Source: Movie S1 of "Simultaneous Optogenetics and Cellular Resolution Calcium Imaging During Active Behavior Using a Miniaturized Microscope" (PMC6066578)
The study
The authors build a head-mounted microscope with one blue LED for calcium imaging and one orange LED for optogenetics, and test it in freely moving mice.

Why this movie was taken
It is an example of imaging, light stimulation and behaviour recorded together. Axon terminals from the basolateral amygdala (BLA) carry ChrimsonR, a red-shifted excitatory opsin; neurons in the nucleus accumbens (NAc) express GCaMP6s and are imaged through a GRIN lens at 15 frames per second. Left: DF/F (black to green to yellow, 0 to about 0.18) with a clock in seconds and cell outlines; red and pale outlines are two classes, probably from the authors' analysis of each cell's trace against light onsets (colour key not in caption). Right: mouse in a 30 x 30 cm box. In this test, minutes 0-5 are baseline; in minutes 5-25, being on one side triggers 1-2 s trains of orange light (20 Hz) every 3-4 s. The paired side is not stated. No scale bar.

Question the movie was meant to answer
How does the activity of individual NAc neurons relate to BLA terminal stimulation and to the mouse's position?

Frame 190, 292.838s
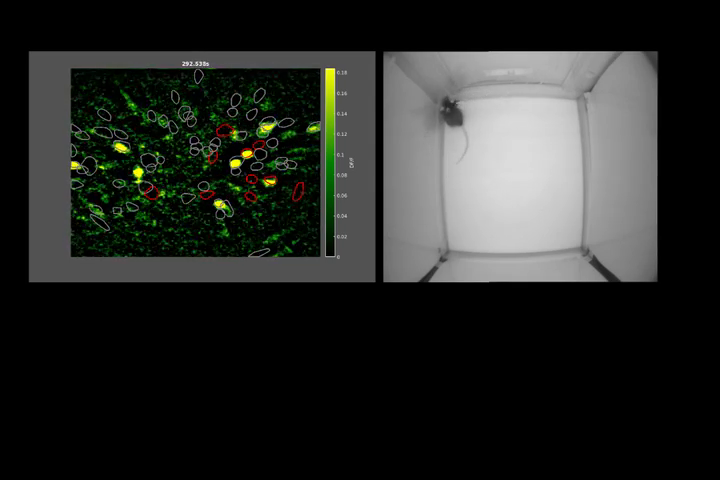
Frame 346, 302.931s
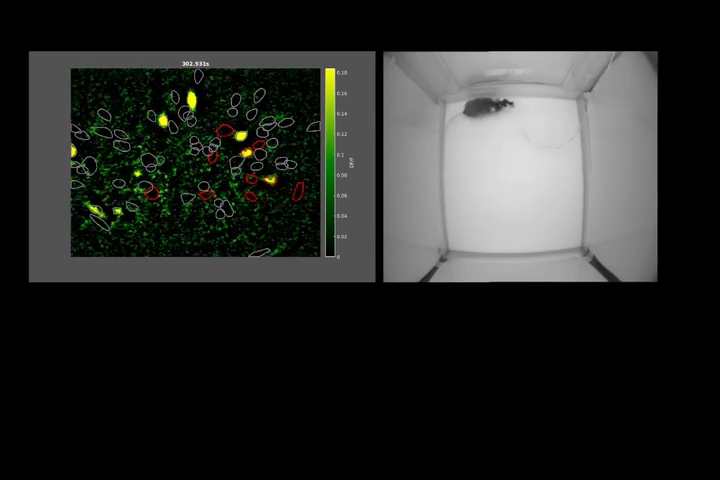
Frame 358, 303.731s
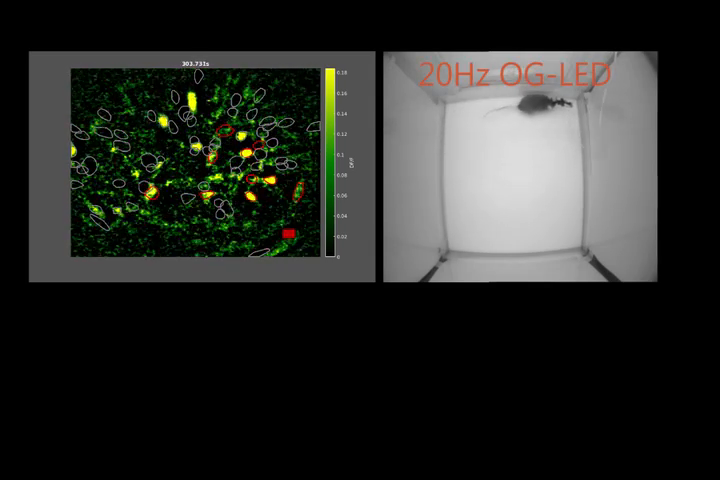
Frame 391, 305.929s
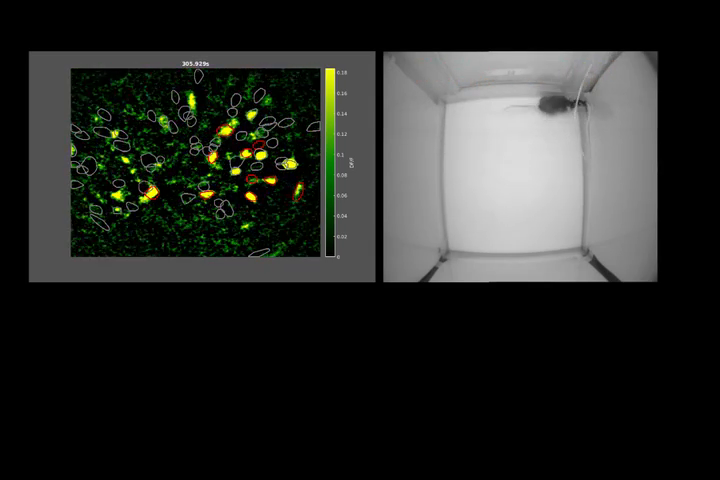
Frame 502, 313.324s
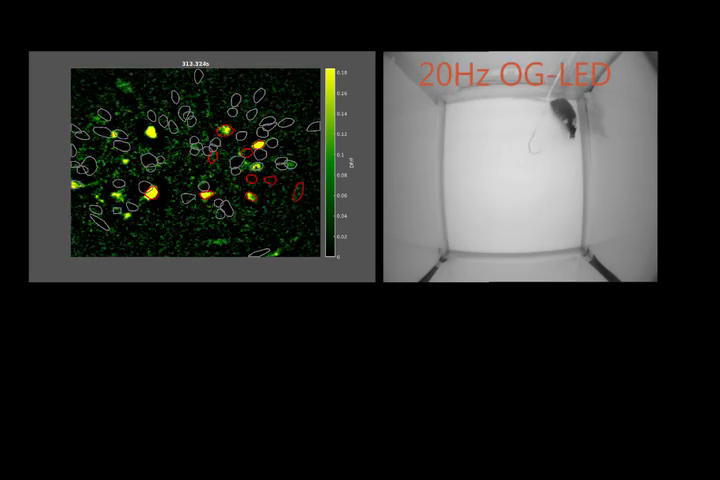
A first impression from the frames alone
Light-responsive NAc cells fire spontaneously before stimulation but seem to lose that activity once trains begin. Seen: in baseline, the right-hand red cell shows signal for many seconds (frames 129-346) and the centre-right red cell is active in several of the same frames. After the first trains, the right-hand cell is bright mainly after light. The centre-right cell stays active to about 314 s and is then mostly silent until re-entry. During the 12 s without light (frames 1070-1219), neither shows the sustained activity seen in baseline. Inference: stimulation may replace ongoing firing with brief evoked responses, through afterhyperpolarisation, synaptic depression, feedback inhibition or neuromodulation. A change in behaviour or in which natural inputs are active could look the same. The notes report the parts but do not link them. The baseline is only about 20 s.

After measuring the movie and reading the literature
Light-driven accumbens cells go quiet between stimulation bouts
Two reward-area neurons that were active on their own before light stimulation of their amygdala input were silent in the movie's one light-free gap afterwards, but most unresponsive neighbours that had been active went silent too, and only a longer trace already printed in the paper hints at something lasting.

The decisive tests, every cell's event rate across the 30 min session and the same in mice without opsin, cannot be run from these files. The one test of specificity that can be run in the movie came out against the claim.

The observation itself holds. Before any light, the right-hand red cell climbs from about 282 s to a plateau near 0.13 DF/F; afterwards it answers 14 of 14 trains and falls to rest between them, with a mean of 0.001 in the light-free gap against 0.092 in baseline. The centre-right cell has long events in baseline, responds above 0.06 to 6 of 14 trains, is silent in the gap and responds in full at re-entry. The footprints do not move by more than about 2 pixels, and the right-hand cell's intact evoked peaks argue against bleaching or a lost outline.

The movie does not show that this belongs to light-responsive cells. Only 3 of 10 red cells were active in the baseline shown, and all 3 are silent in the gap; but so are 10 of 16 grey cells, and no choice of thresholds separates the groups (p 0.26-1.00). Grey cells active in one window are silent in a later 7.5 s window 59-71% of the time. One red cell stays saturated in the gap. Grey onset rates also fall during light, from 3.03 to 1.81 and 1.51 per cell per minute, and are 2.46 in the gap, so part of any change may be population-wide or tied to the side of the box.

Figure 5B is stronger, and it is already printed. It appears to be the same session, and its top trace the right-hand cell; I infer this from contours, timing and shape. In 2 of 2 baseline-active red traces, all 5 later light-free stretches are flat, about 185 s in total, while large events occur in 2 of 3 grey traces in the 57 s stretch and 3 of 3 in the last. It also shows that the right-hand cell's plateau just before light is unusual for it, so a 20 s baseline overstates its normal activity. The traces are the authors' examples, and the encoder's criterion favours cells quiet outside trains.

What is seen is silence in two cells; a causal role for stimulation and all mechanisms are untested. The nearest opened papers are the source, which plots it without comment, and human BLA stimulation work in which suppression is common. I rate it mostly ordinary turnover in the movie, with a modest hint of a lasting change in Figure 5B.

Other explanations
1. Lasting loss in responsive cells caused by stimulation (about 20%). For: 2 of 2 plotted cells, 5 of 5 stretches, while grey traces fire in the two long stretches. Against: no control, 1 mouse, 2 cells; not distinguishable in the movie.

2. Behavioural or motivational state, including leaving a preferred side (about 25%, may coexist). For: grey onset rate is lower in light blocks (1.81, 1.51) than in baseline and gap (3.03, 2.46), so activity tracks side or light across the population; baseline was at the upper left, the gap at the lower left. Against: horizontal position is alike (x 57 and 63 px), though median speed is somewhat higher in the gap (10.9 against 7.1 px/s).

3. Selection (contributes, about 30%). The encoder needs R2 >= 0.05 across the session, favouring cells with few events outside trains, and the traces are chosen examples. Against: these cells did fire in baseline.

4. Bleaching, focus or ROI loss (about 3%). Against: F answers 14 of 14 trains with an unmoved footprint. For C this is weaker, since its evoked response fails in 8 of 14 trains, though it returns in full at re-entry.

5. Clipping of the display (about 2%): negative values are hidden in the movie, but Fig 5B is unclipped and shows the same silence.

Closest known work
Nearest: PMC6066578 (opened; the source). Same session and apparently the same cell in Fig 5B; it plots the effect but does not describe or quantify it. What is left as new is only the remark that 2 of 2 baseline-active plotted red cells stay silent off-light, and the grey-cell base rate measured here.
PMC12448748 (opened by passages): BLA theta-burst electrical stimulation in humans modulates about 30% of units, with suppression most common. Same: BLA stimulation reduces ongoing firing in some neurons. Differs: human, electrical, 1 s windows, other areas.
PMC8635139 (opened by passages): BLA and PFC inputs gate each other in NAc MSNs in slices. Differs: slices, no spontaneous activity.
PMC9886947 (opened by passages): BLA-to-NAc-shell self-stimulation; behaviour only in passages read.
PMC3627185 (could not be opened): prefrontal suppression of other inputs to ventral striatum, known here by title only; a lead, not a test.
Searches 19, 20, 22-26, 32, 33 found no paper reporting loss of spontaneous calcium events in BLA-driven NAc cells; this covers open papers' titles and abstracts only.

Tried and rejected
Red-specific loss within the movie: tested at 20 threshold settings, p 0.26-1.00, not supported. Silence as rare for an active cell: rejected, grey cells do it 59-71% of the time. Neighbour signal or shifted field for F: not supported, footprints agree within about 2 px. Bleaching or ROI loss for F: rejected. Speed and position: side matches, vertical position and speed do not fully. My earlier statement that grey cells fire in the same stretches was too broad: it holds for 2 of 3 traces in the 57 s stretch and 3 of 3 in the last. Figure traces could not be digitised and were read by eye. A check failed on memory and was rerun as a check.

